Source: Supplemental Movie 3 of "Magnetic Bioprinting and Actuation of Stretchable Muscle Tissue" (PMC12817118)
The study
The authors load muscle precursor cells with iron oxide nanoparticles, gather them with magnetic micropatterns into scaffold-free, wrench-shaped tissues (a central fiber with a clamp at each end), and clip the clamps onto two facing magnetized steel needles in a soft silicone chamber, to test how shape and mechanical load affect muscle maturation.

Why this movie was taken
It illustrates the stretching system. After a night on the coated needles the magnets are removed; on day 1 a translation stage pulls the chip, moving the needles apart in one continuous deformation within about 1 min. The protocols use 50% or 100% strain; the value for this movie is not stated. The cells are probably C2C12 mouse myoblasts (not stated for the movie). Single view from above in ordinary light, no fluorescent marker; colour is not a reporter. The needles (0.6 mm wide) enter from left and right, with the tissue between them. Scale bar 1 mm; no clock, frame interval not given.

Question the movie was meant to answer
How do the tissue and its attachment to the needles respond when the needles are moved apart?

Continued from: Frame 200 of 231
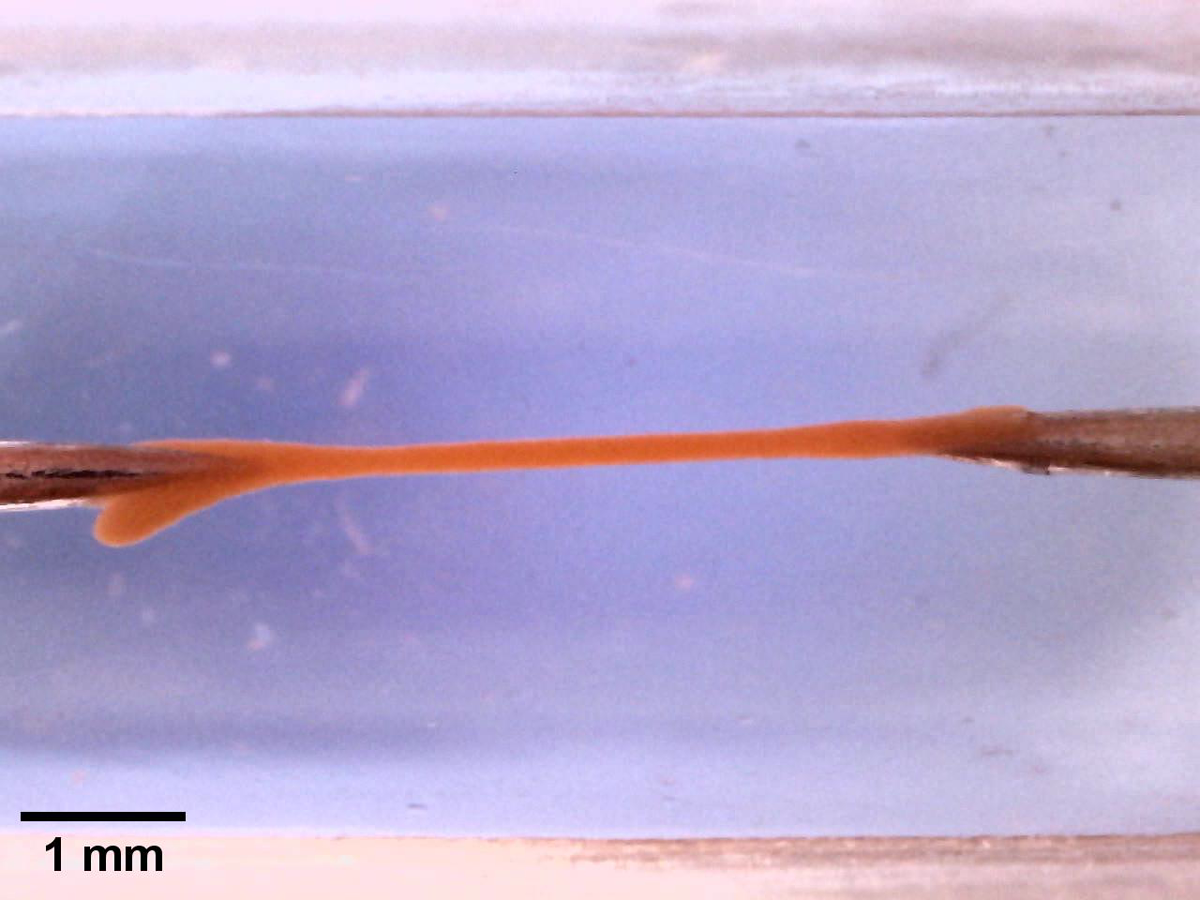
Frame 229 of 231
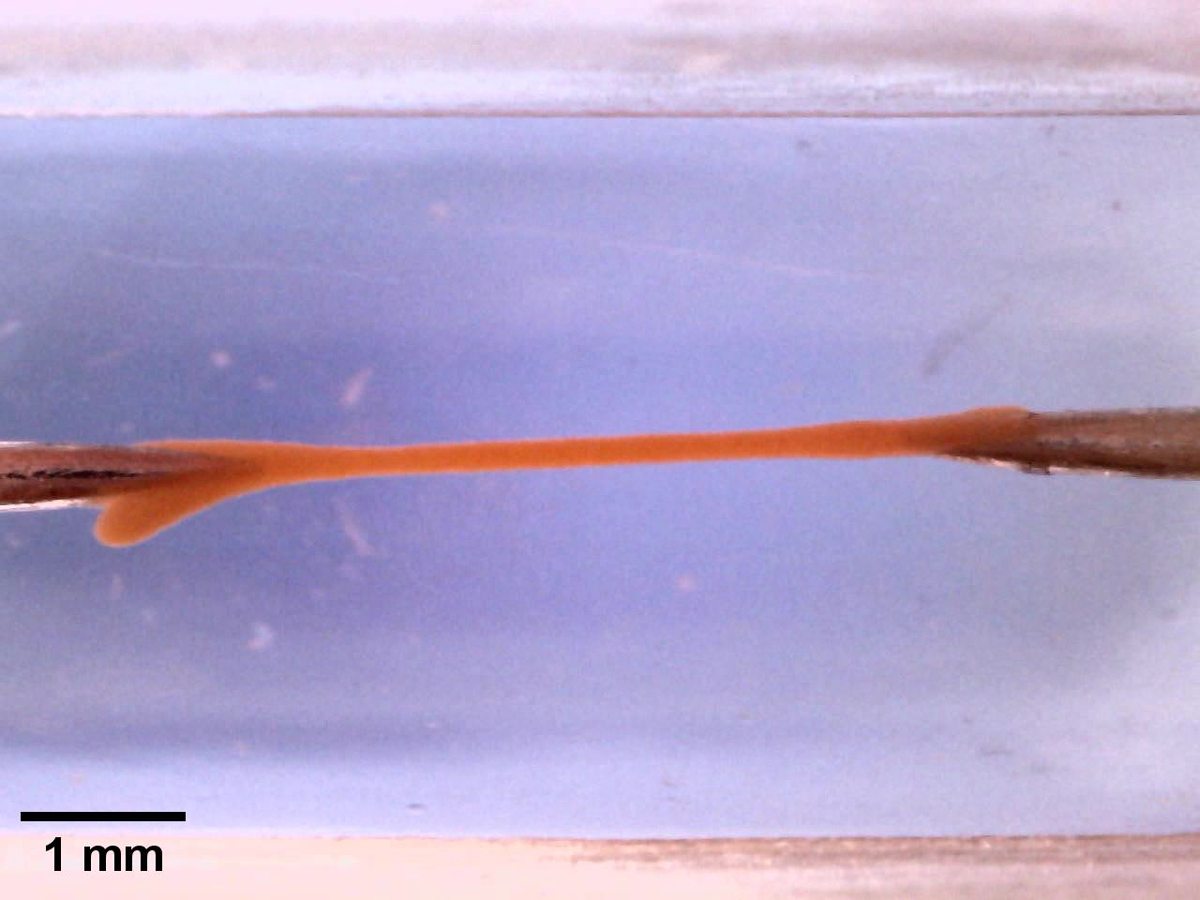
The tissue ends the movie as it has been through the whole hold: its slender part stretched by nearly three quarters of its starting length, unbroken and fixed to both needles. Fiber, clamps and free arm show no visible change over this third still interval, so no delayed necking or peeling appears while the movie lasts.

For the movie's question, the tissue followed the needles. The slender fiber took nearly all of the strain and thinned evenly, while both clamps held without visible slip, so my early guess of a weak left anchorage finds no support at this load. Cell–cell junctions and matrix in a day-old, scaffold-free tissue therefore survive a fast pull of this size. How much is elastic cell stretch and how much is neighbours sliding remains open, since the needles never return. Any gain in myoblast alignment or fusion would need later imaging.

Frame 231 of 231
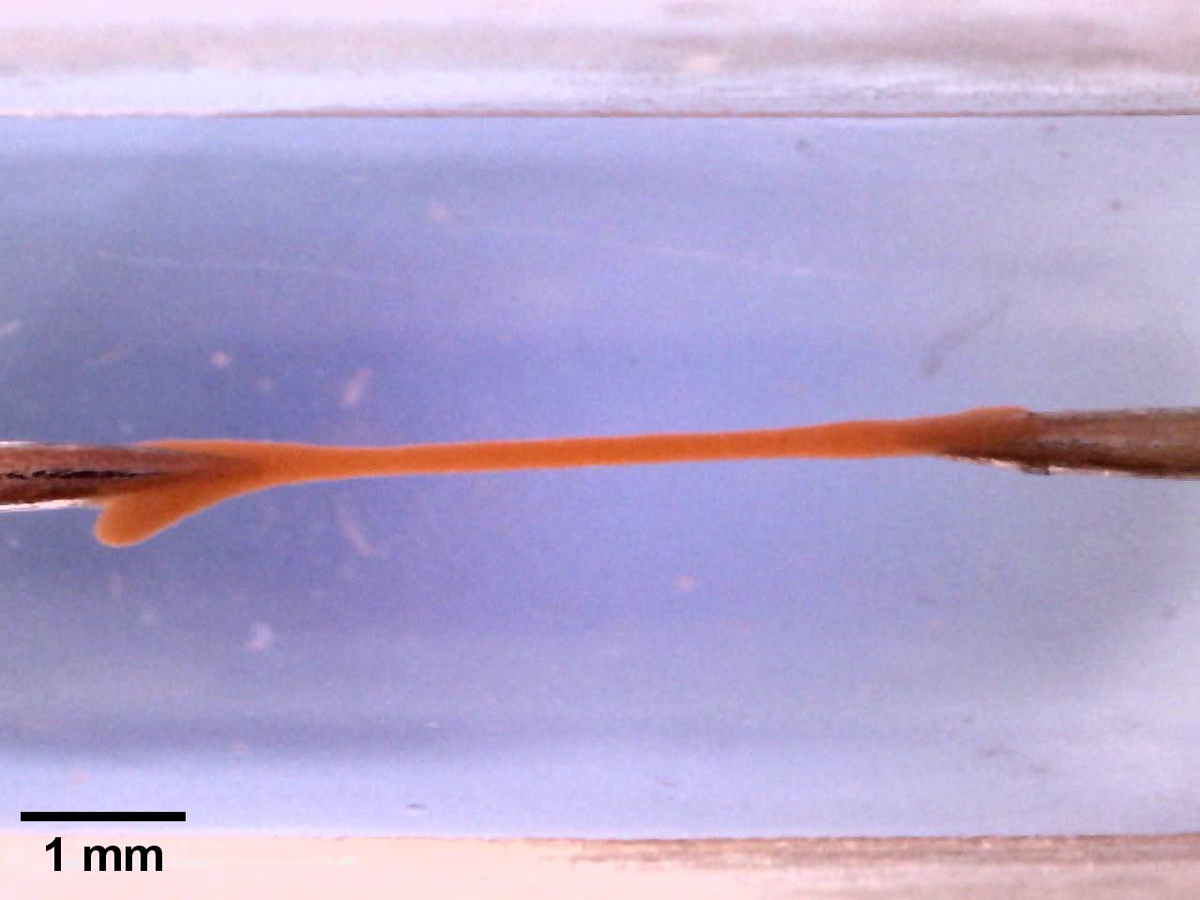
The tissue stays stretched and anchored through these last two frames, with no visible change in the fiber, the clamps or the free arm. So short an interval adds almost nothing to the hold already described. It shows only that neither the fiber nor its grip on the needles has failed by the end of the movie.

The conclusion therefore stands: the young tissue follows the needles until its slender part is about 1.7 times its starting length, and the whole tissue about 1.4 times, with no visible failure of its cohesion or its anchorages. Whether the cells still bear the full tension or have partly relaxed it by remodelling actin and junctions cannot be read from a constant outline.

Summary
The tissue is a scaffold-free cable of muscle precursors, probably C2C12 myoblasts, held together by cell–cell junctions and whatever matrix the cells have secreted, and gripping a needle at each end. At frame 1 it is intact and straight, about 4 mm long from clamp end to clamp end, with a slender free part about 2.3 mm long and 0.22 mm thick. The movie has no clock, so events can be dated only by frame; the protocol puts the pull at about 1 min. Lengthening starts near frame 22, proceeds in bursts and stops near frame 140. The free part is about 4% longer at frame 30, 19% at 58, 32% at 84, 52% at 113 and 73% at 142. It takes nearly all of the strain and thins to about 0.17 mm, close to what constant volume predicts, while the clamps change little, so the whole tissue is only about 42% longer. From frame 142 to 231 it is held with no visible change, its length steady to about 0.02 mm. The cells probably stretched and partly slid past one another, with junctions, matrix and cytoskeleton sharing the load, but single cells and force are not visible.

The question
The movie answers this clearly for shape and attachment, and only partly for mechanics. The tissue follows the needles as they separate, its free part reaching roughly 1.7 times its starting length without tearing or local necking (compare frames 1, 58 and 142). Both clamps move with their needles without visible slip (under about 0.05 mm) or peeling, including the left one, which seems to hold mainly through one arm. Frames 142, 200 and 231 show that fiber and anchorages survive the hold. The extension is about 42% of the whole tissue, 65% of the apparent gap between needle tips and 73% of the free fiber: closer to the 50% than the 100% protocol, but the movie does not say which length the protocol uses. It also cannot show whether the stretch is elastic, how much stress relaxes, what holds the clamps, or whether maturation follows.

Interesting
1. The projecting arm of the left clamp keeps its shape throughout, so the cells near its end are probably almost unloaded while the fiber is stretched (moderate confidence: its base overlaps the needle and may adhere there). It could serve as an internal unstrained control. Staining actin, YAP and myogenin in arm and fiber later would test this, allowing for the arm's different geometry.

2. Strain stops at the anchorages. Surface irregularities on the fiber spread apart by about 70–80% along its middle, whereas the tissue overlying the needles is carried almost rigidly (fairly confident). Cells in the free fiber therefore meet well over the average strain of the whole tissue, and cells in the clamps almost none, so myoblast alignment or fusion might differ between them. Tracking labelled nuclei or beads would show whether single cells stretch as much as the fiber does.

3. The fiber keeps its length and thickness from frame 142 to 231. The cells may still bear the tension or may have relaxed it by remodelling junctions and actin (undecided); suspended epithelial monolayers relax to a plateau within about a minute [PMC7029884]. Force sensing during the hold, then returning the needles with and without blebbistatin, would separate elastic recoil, lasting cell rearrangement and active contraction.

